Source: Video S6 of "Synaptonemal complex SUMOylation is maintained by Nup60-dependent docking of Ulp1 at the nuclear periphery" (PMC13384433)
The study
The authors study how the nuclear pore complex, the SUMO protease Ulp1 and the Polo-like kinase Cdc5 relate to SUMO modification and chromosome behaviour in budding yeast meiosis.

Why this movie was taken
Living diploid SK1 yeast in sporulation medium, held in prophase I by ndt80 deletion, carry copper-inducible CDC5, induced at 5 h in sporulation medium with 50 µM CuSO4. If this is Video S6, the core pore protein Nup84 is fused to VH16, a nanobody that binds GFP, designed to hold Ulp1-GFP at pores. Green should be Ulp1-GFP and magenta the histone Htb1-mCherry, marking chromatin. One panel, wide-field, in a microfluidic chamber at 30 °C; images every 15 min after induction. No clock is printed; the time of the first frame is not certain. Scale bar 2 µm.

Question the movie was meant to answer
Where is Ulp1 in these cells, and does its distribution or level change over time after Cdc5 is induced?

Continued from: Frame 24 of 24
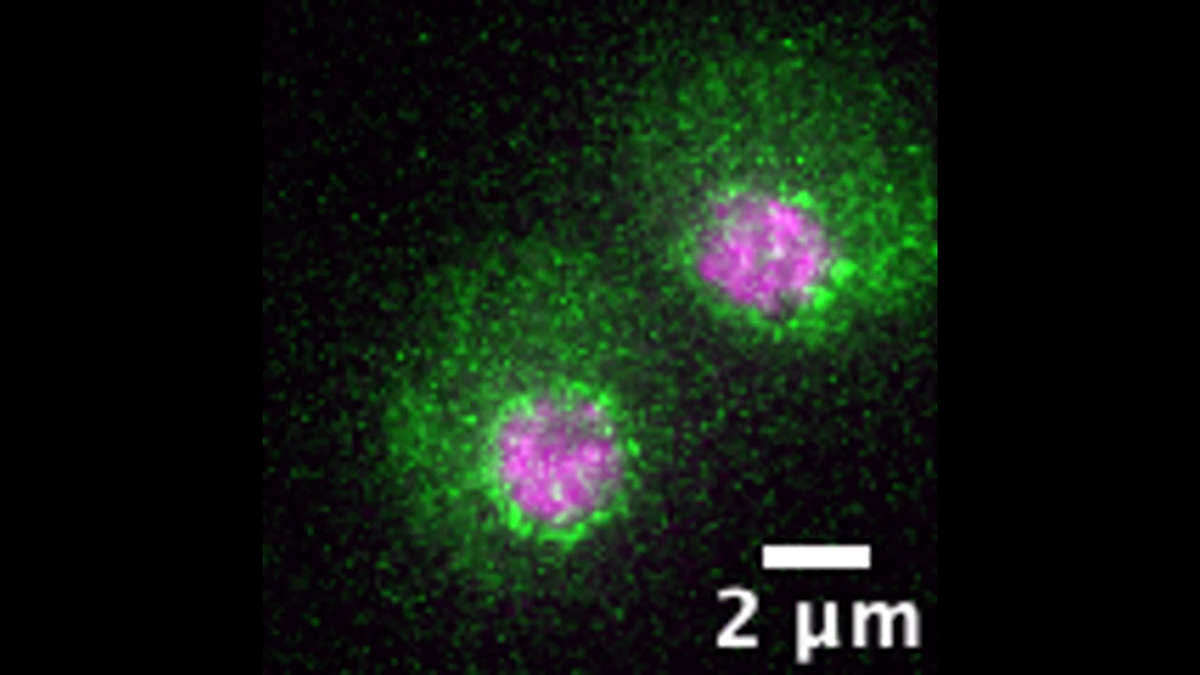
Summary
These yeast cells are held in prophase I because, without Ndt80, they cannot switch on the pachytene-exit genes; copper supplies Cdc5 alone. Ulp1, which matures SUMO and removes it from proteins, normally works from nuclear pores, and Nup84-VH16 should add a second anchor there. At the start, Ulp1 forms a bright, nearly continuous rim around the chromatin. It remains mainly at the envelope throughout, while the arcs change, but from about 2 h 45 min the rim slowly weakens and becomes more beaded. The central rim ends about 30% dimmer, an underestimate because it is saturated early, while the cytoplasm beside it loses only about 10%; the neighbour, fully visible later, follows the same course. Ulp1 signal over the chromatin shows no lasting rise and is lower late, so there is no sign of release into the nucleoplasm. Both cells drift together, and their nuclei also move and change shape within them. Htb1 marks one undivided mass per cell, as expected under the arrest.

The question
The movie answers this partly. Location is clear: Ulp1 is mainly at the nuclear envelope in both cells, least sharply late in the neighbour. Its distribution does not switch abruptly, but the rim falls from about twice the brightness of the nearby cytoplasm to about one and a half times. A companion movie of this set shows what release looks like: there the rim largely disappears between about 1.5 and 2 h 15 min, leaving almost uniform signal across the cell. Nothing like that happens here. In another companion movie the rim also persists while rim and cytoplasm dim together, so some fading may be general. Because the cytoplasm fades less here, bleaching alone is an incomplete explanation unless autofluorescence dominates the haze; slow leakage or falling Ulp1 level could contribute. The movie supports substantial, not complete, retention. It cannot show that the tether or Cdc5 is responsible: the companion strains are not identified here, and an identified untethered strain, an uninduced control, bleaching correction and more than two cells are needed. The strain identity and start time of this movie are also inferred.

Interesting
1. Nuclei move up to about 1.4 µm per frame, but both cells drift together by several micrometres, so much of this is not nuclear motility. Movement within a cell still reaches about 0.9 µm in one frame, as when the neighbour's nucleus moved inward near 2 h 15 min. Actin pulling on telomeres is a likely cause, but those pulls last seconds (PMC8656277) and rolling contributes, so I am moderately sure that some motion is internal. Faster 3D imaging with a cell-edge marker, with latrunculin B or without Csm4, would test this.

2. Cytoplasmic haze persists on one side of each nucleus, even after the neighbour's nucleus moved back toward it, and keeps its brightness better than the rim. It could be unbound Ulp1, autofluorescence, or signal excluded from a vacuole elsewhere. I am fairly sure of the asymmetry but not of its cause. A strain without GFP, a vacuole marker and z-stacks would separate these.

3. Htb1 looks patchier at the end in the central nucleus, and the neighbour showed a chromatin-poor centre (frames 14–15), then smaller gaps and notches. Chromosome reorganisation after synaptonemal complex disassembly, or the nucleolus, could explain this; my confidence is low because focus varies. Imaging Zip1 and a nucleolar marker in 3D, with and without copper, would test it.

